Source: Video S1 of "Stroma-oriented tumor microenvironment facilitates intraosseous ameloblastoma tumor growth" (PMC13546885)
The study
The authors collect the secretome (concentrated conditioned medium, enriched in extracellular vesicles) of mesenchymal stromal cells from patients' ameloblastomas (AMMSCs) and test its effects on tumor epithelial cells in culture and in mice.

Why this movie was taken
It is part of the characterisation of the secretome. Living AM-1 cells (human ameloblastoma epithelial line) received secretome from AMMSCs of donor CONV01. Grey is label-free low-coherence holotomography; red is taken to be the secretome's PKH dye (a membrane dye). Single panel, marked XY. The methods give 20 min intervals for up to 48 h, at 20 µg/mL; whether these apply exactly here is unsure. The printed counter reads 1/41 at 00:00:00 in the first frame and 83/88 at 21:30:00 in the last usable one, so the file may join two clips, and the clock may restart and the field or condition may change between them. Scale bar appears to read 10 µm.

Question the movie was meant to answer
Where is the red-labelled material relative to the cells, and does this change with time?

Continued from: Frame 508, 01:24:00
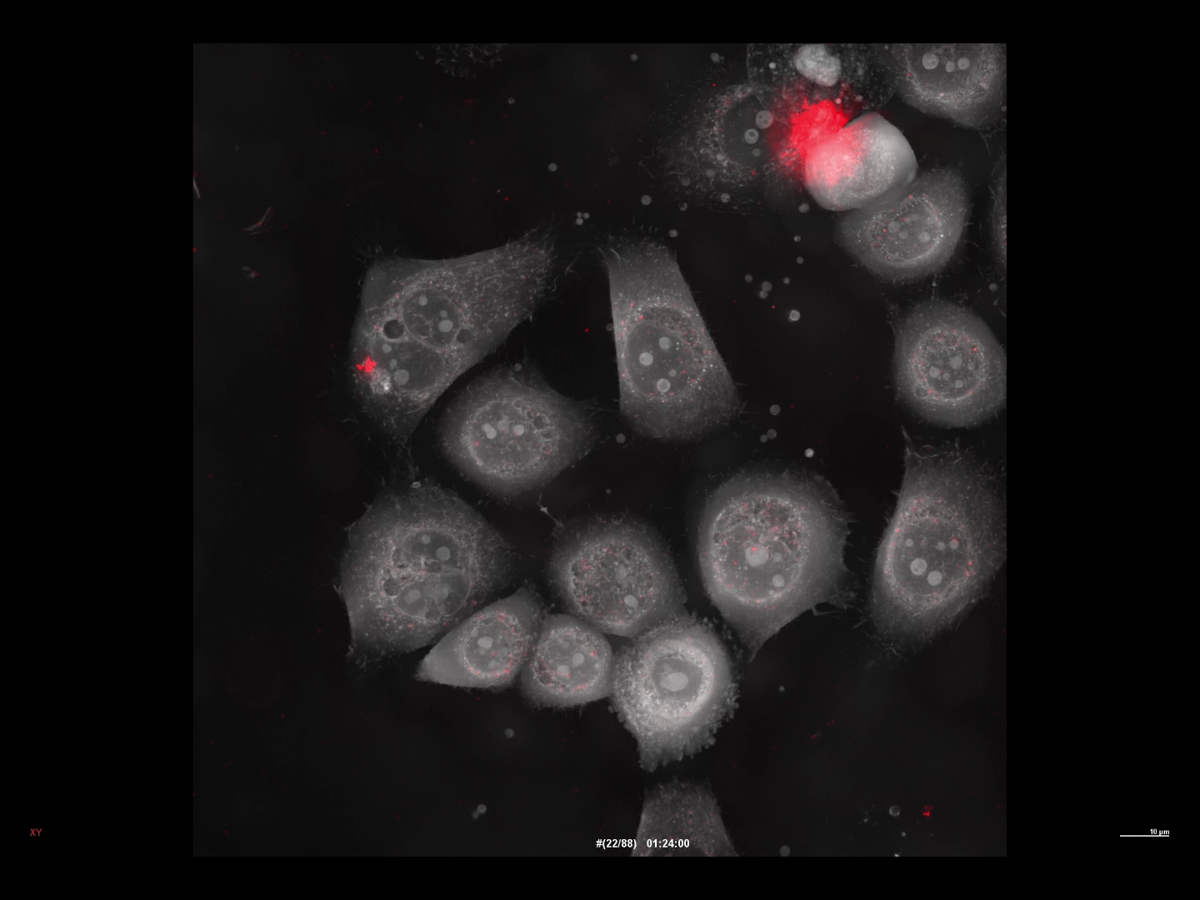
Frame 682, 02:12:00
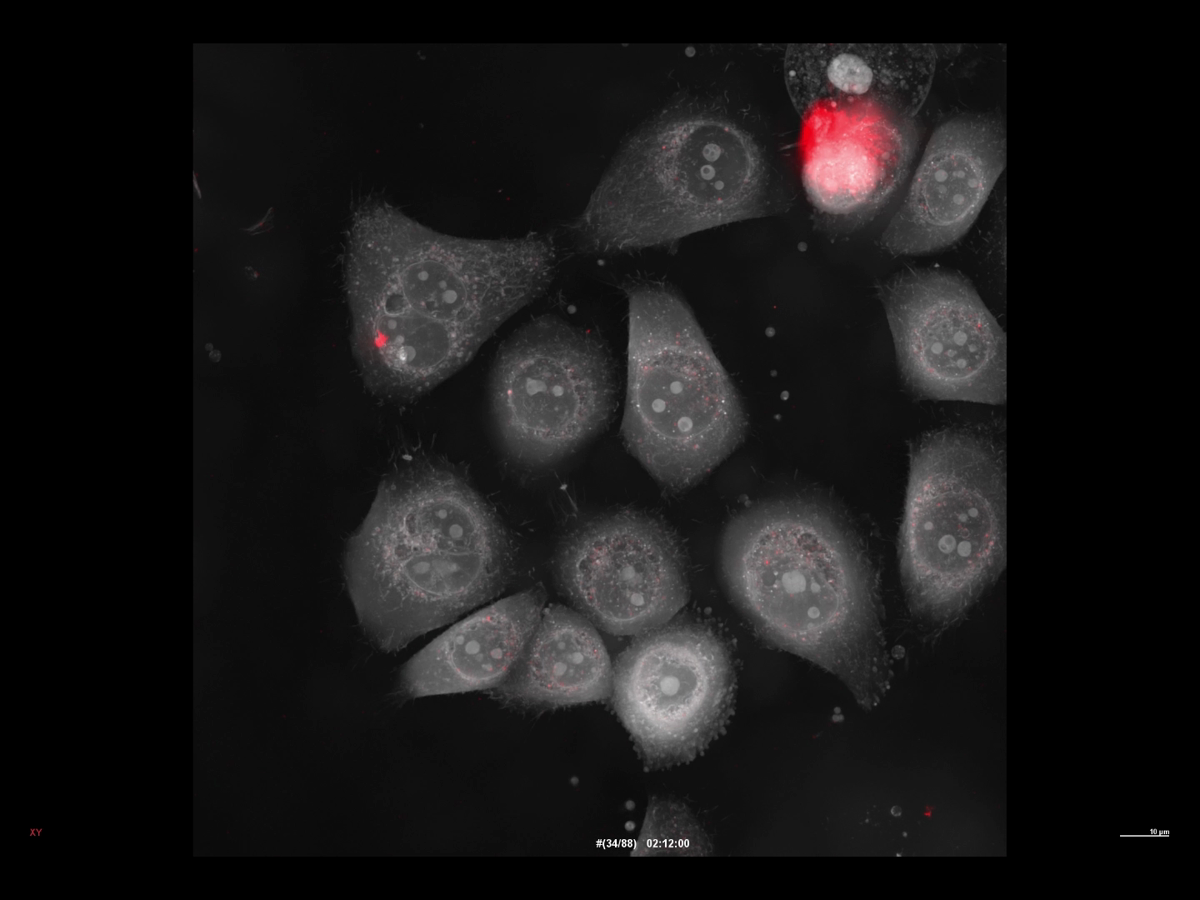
The AM-1 cell beside the large deposit is migrating away from it. It extends a broad, fibrous front about 20 µm toward the vacuole-bearing cell, reaching that cell's tip around 01:44-01:52, then draws its own tip back slightly as its nucleus follows by about 10 µm. The deposit stays behind, so it was not inside this cell.

The former mitotic cell's outcome is now clear: one daughter flattens, with a nuclear outline and nucleoli emerging between 01:40 and 02:00, while its sister stays a dense sphere, much of it covered by the deposit. Unequal re-spreading of sisters would explain this. The dying balloon cell above them comes further into view, its contents pale and granular and its nucleus shrunken; the secretome cannot be blamed from one case.

The compact lower cell keeps its knobbed edge and nucleolus without dividing, which favours stress over mitosis. The older sisters stay about 40 µm apart, with the presumed midbody still between them.

The small clump again travels with its cell. Fine perinuclear puncta persist. They read dimmer at most time points from 01:56, but so does a speck fixed on the bare substrate, so the cells need not have lost label.

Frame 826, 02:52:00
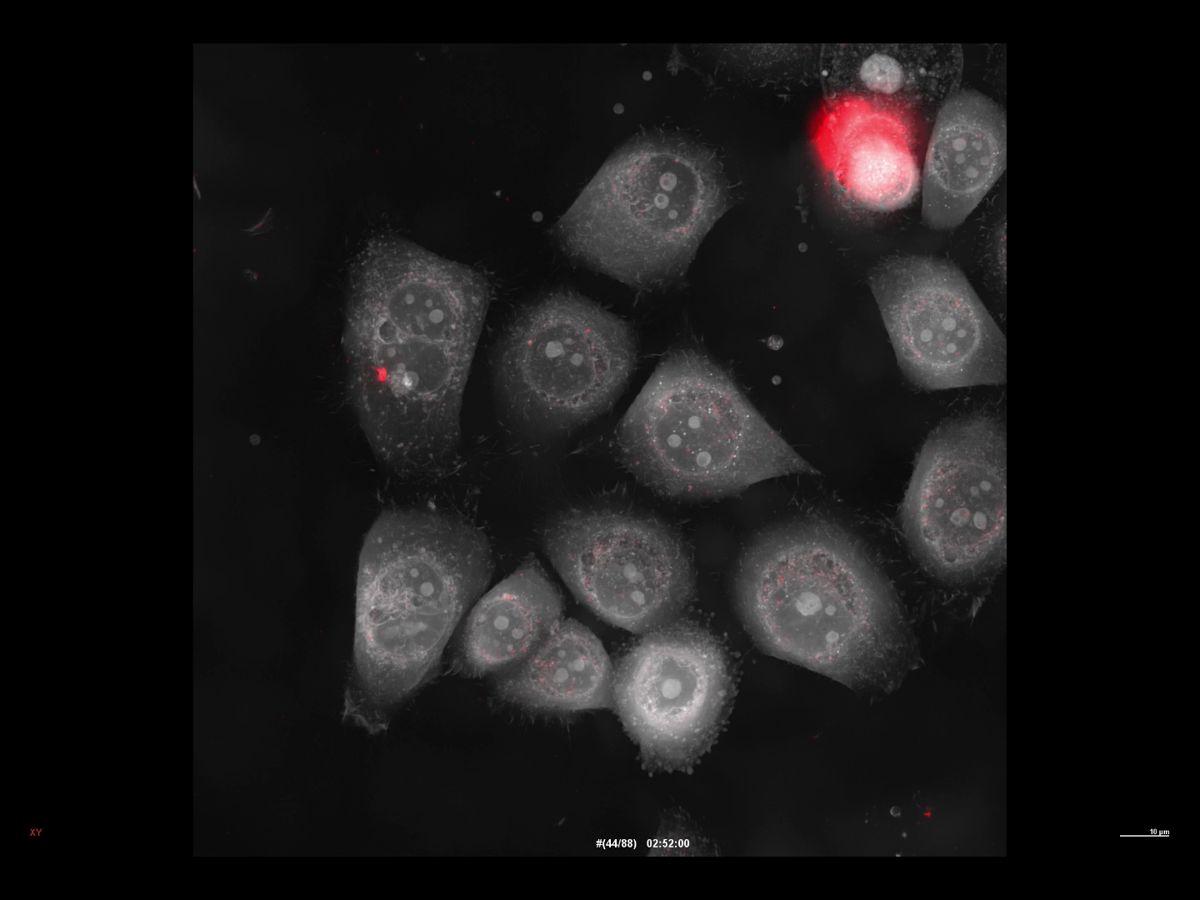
The AM-1 cells keep crawling and reorienting. Between 02:44 and 02:52 the cell that left the large deposit abruptly pulls in its trailing end and its nucleus lurches forward, as when rear adhesions release under actomyosin tension. The central pointed cell retracts its upper tip and, from about 02:36, draws out a new one at its lower right. The vacuole-bearing cell withdraws its side arm and extends downward, losing contact with its neighbour; it and the cell below appear binucleate, perhaps from failed cytokinesis.

The small clump again travels about 7 µm with its cell, keeping its place beside the vacuole, and now lies about 6 µm inside the cell's outline. The cell may have engulfed it, or spread its margin over or beneath it. In the round cell beside the central one, a labelled punctum stays at the same side of the nuclear rim for 40 minutes as the nucleus moves about 8 µm. That is better evidence for a perinuclear endosome, though XY alone cannot exclude surface attachment. Overall, no clear build-up appears.

The deposit, dense cell and dying balloon shift together, suggesting they are stuck to one another. The knobbed cell remains undivided.

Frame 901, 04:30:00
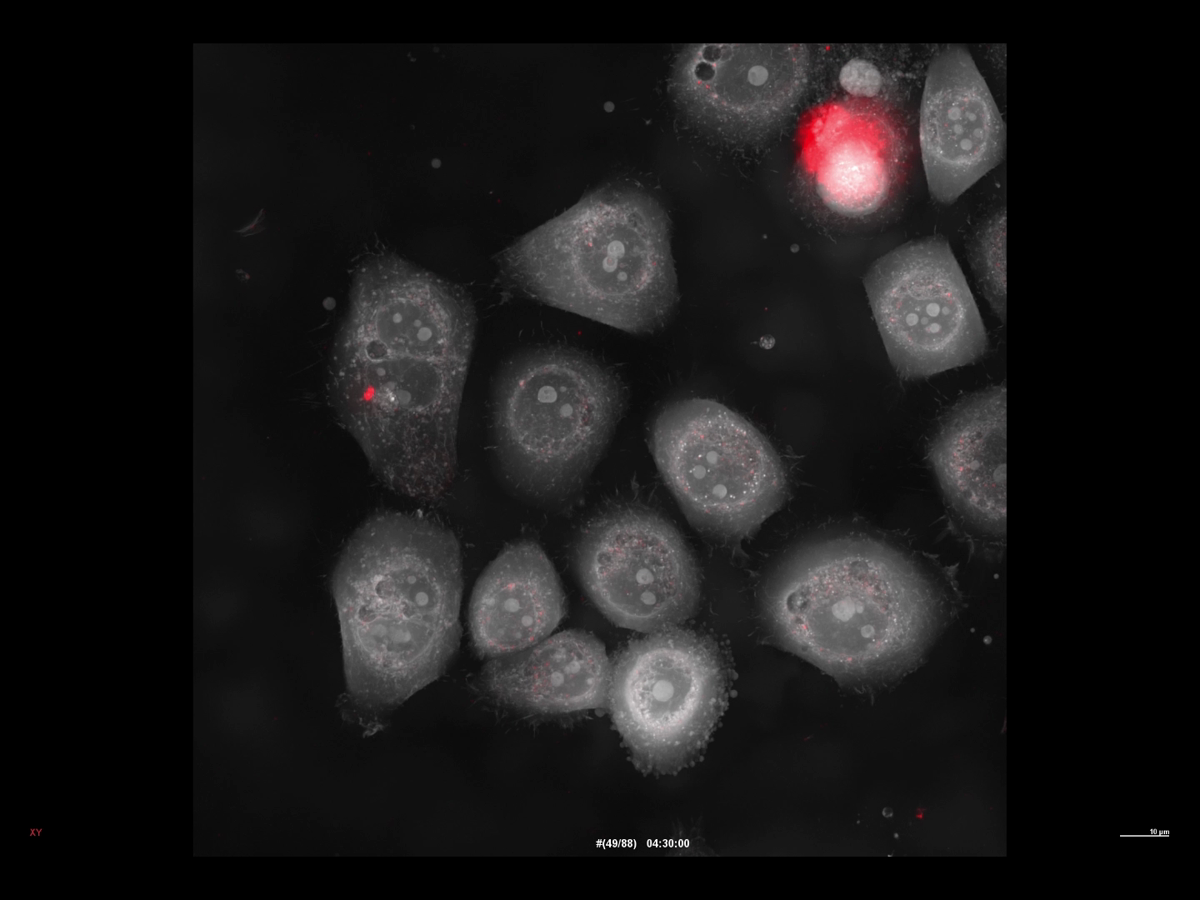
The AM-1 cells keep migrating, but time points are now 30 minutes apart after 03:00, so brief protrusions are missed. The cell that left the large deposit moves its nucleus another 15 µm or so in 98 minutes and draws out a new side tip. A broad newcomer with low-index vacuoles beside its nucleus crawls in near the deposit by 04:00. The central cell keeps a pointed tail until 03:30, then withdraws it and becomes a compact oval by 04:30. Its nuclear outline and nucleoli persist, so rear retraction explains this better than mitosis for now.

By 04:00 the lower-right cell has a new low-index vacuole beside its nucleus, probably from fusion of macropinosomes or swollen endosomes. It carries no obvious label, so it is not evidence of vesicle uptake.

The small clump again shifts with its cell's vacuole. A labelled punctum remains at the same side of the round cell's nuclear rim, consistent with a perinuclear endosome, and fine puncta elsewhere show no clear build-up.

The dense daughter under the deposit stays rounded, its flatter sister lying partly beneath it; the deposit and the attached dying cell may be slowing its re-spreading. The knobbed cell remains undivided.

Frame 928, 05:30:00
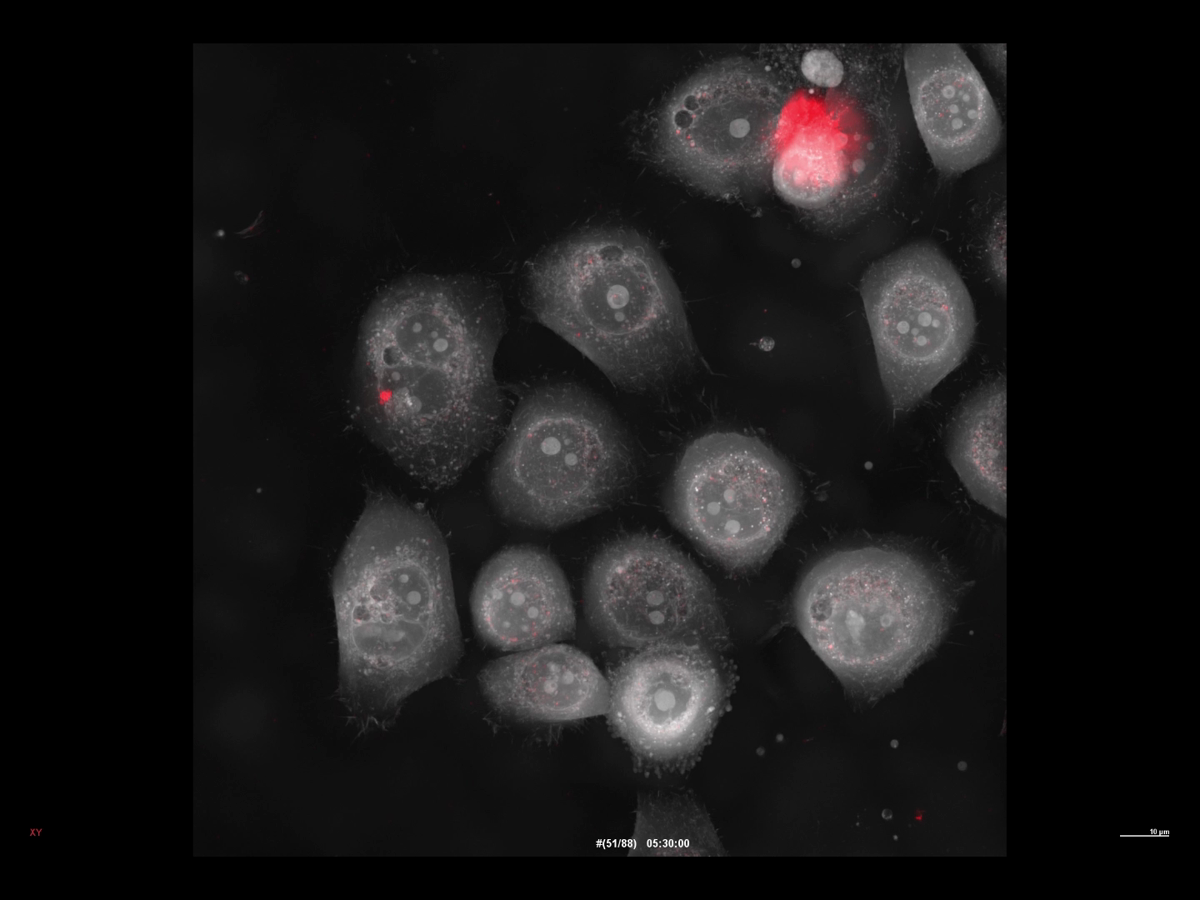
The upper triangular AM-1 cell, the one that left the large deposit, is repolarising: it withdraws its left tip by 05:00 and extends toward the lower right, a probable shift in actin protrusion and rear contraction. Its margin advances over a labelled speck that stays fixed, a clear warning that overlap in XY can mean substrate-bound material rather than uptake. Low-index vacuoles appear beside its nucleus, and its touching nucleoli become one round body, suggesting the coalescence expected of liquid-like nucleoli, though overlap is possible.

As the large deposit and the dense daughter shift sideways, the flatter sister emerges beside them by 05:30 with its own nucleus and nucleoli. Nucleolus-like bodies also show inside the dense daughter, so it is probably a living, slowly spreading interphase cell. The vacuole-bearing newcomer now reaches this group.

Fine puncta look slightly clearer in vesicle-rich pockets beside several nuclei, compatible with gathering perinuclear endosomes, but not proof of net accumulation. The small clump still travels with its vacuole-bearing cell. The central cell rounds but keeps its nucleus and nucleoli, so it is not visibly in mitosis.

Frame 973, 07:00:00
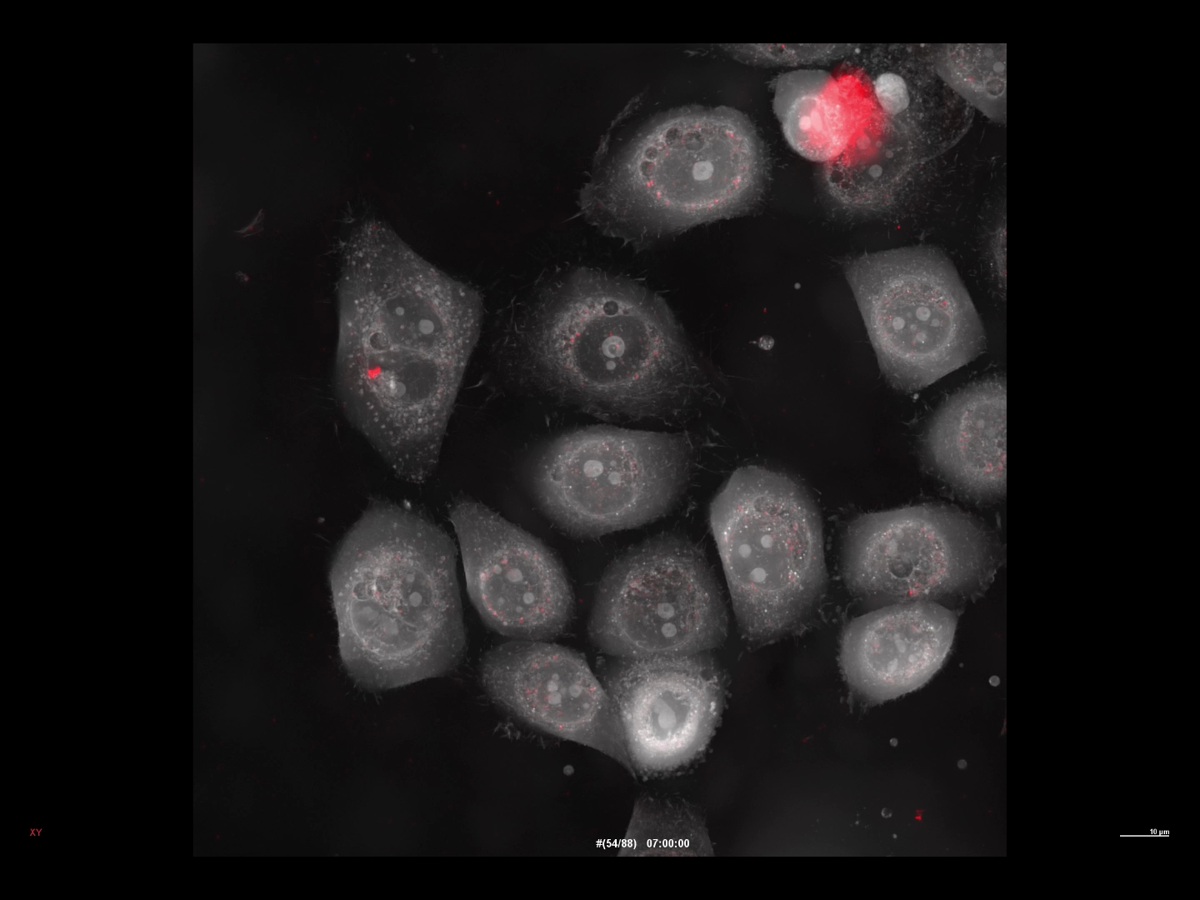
The lower-right AM-1 cell divides. It is still flat with an intact nucleus at 05:30, a dense sphere about 24 µm wide at 06:00 and two daughters by 06:30, so mitosis and cytokinesis fall between widely spaced time points. By 07:00 both flatten and re-form nuclei. Both contain fine labelled puncta, as expected if endosomes are partitioned; the upper one also has a brighter spot beside a low-index vacuole. The right-edge cell briefly rounds and blebs, possibly another mitosis, but it is cut off.

In the broad newcomer beside the deposit, vacuoles multiply from two or three to about six and puncta line the nuclear rim, a pattern expected of perinuclear endosomes, though surface label remains possible. Label looks brighter everywhere at 07:00, but a speck fixed on the substrate brightens just as much, so this step is not uptake. The small clump moves about 5 µm with its cell.

As the deposit shifts, the dense daughter beneath shows a nucleus and a clear nucleolus, which supports a living interphase cell, and its flatter sister keeps its own nucleus. The central cell elongates without dividing.

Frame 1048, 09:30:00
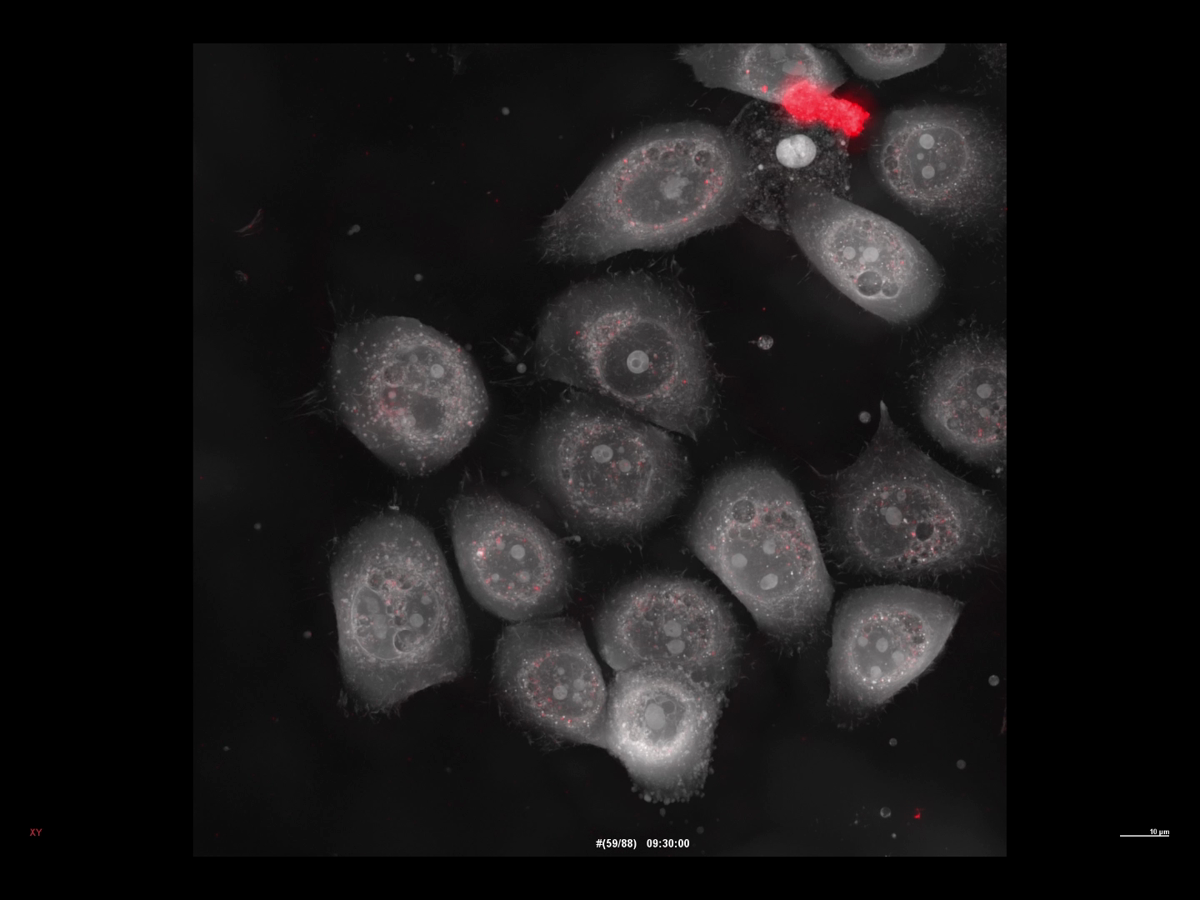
The dense AM-1 daughter under the large deposit finally spreads: by 08:00–08:30 it is flat with a clear nucleus and nucleoli, more than six hours after its sister. The deposit slides off its nucleus and grows more compact, ending against the dying cell, now a pale granular ghost with a condensed nucleus. This supports an external, adhesive aggregate.

The four-nucleolus cell polarises by 07:30 and moves its nucleus about 15 µm toward that ghost, reaching its edge by 08:30. Large vacuoles then appear on the far side of its nucleus, probably macropinosomes or swollen endosomes.

The small clump stays beside its cell's vacuole until 09:00; at 09:30 only dimmer, more scattered label remains there. Breakup inside the cell, detachment or a shift in depth could explain this, so it does not prove internalisation.

Fine puncta gather beside vacuoles in the upper lower-right daughter and line the nuclear rim of the broad newcomer on the ghost's other side, consistent with an endosomal pool. Judged against a speck fixed on the substrate, the amount of label over cells has changed little.

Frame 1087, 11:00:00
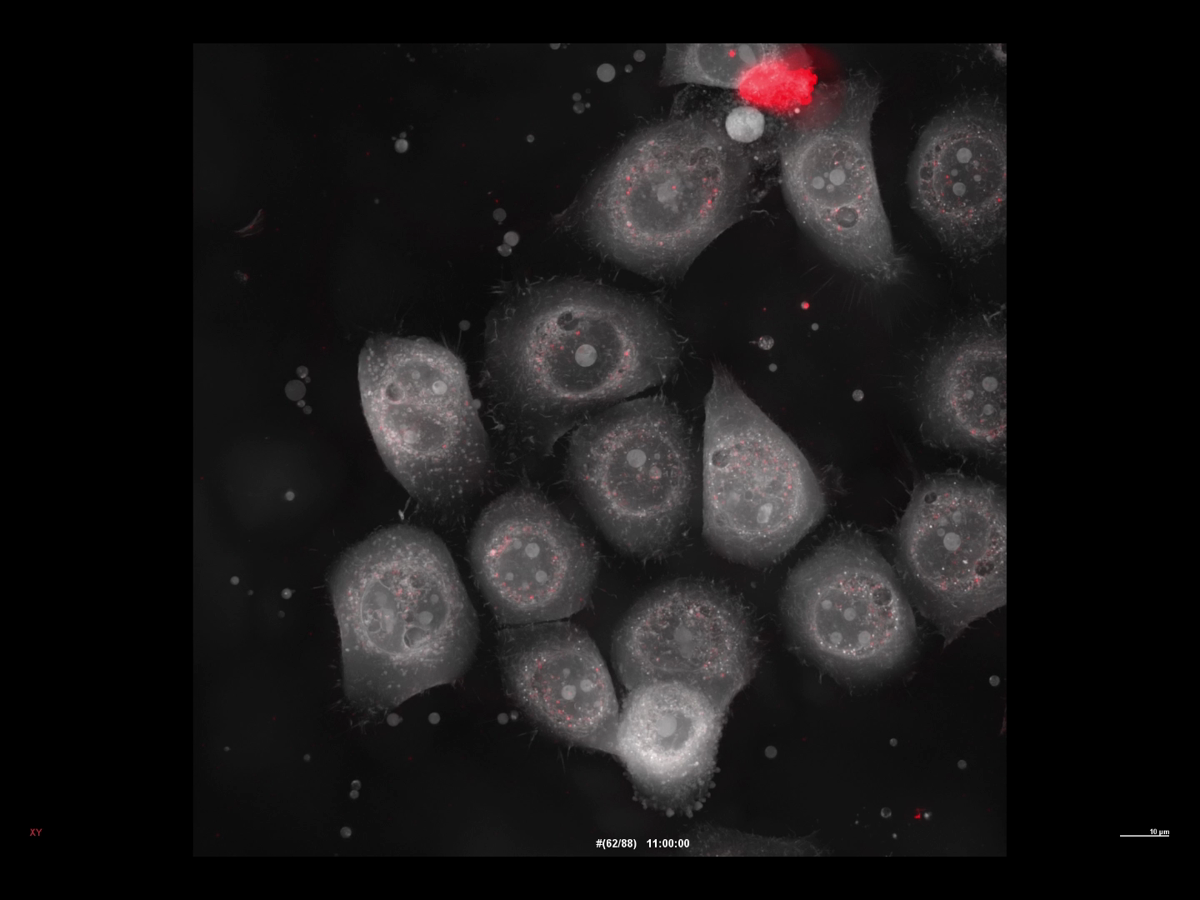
The AM-1 cells are opening new fronts into free space while remodelling their endocytic compartments. The cell beside the ghost reaches past it toward the deposit by 11:00. Its two vacuoles become one by 10:00, probably by fusion, and this is smaller at 11:00. In the one-nucleolus cell, the one that earlier left the deposit, a vacuole appears on one side of the nucleus by 10:00, and a larger one lies in the vesicle-rich pocket by 11:00. Labelled puncta now flank both sides of that nucleus and look brighter around the rim of the vacuolated cell on the ghost's other side. Against a speck fixed on the substrate, label over cells is up by nearly a fifth since 09:30, so a modest real gain is likely; XY still cannot prove uptake.

The ghost's condensed nucleus and the deposit shift about 10 µm together while debris on the substrate stays put, so living neighbours probably drag them. The vacuole-bearing cell extends an upper tip and withdraws it by 10:30; residual label there fades, leaving no distinct clump. The spheres multiplying in the medium are mostly unlabelled, possibly blebs or debris; a bright labelled one is new at 11:00.

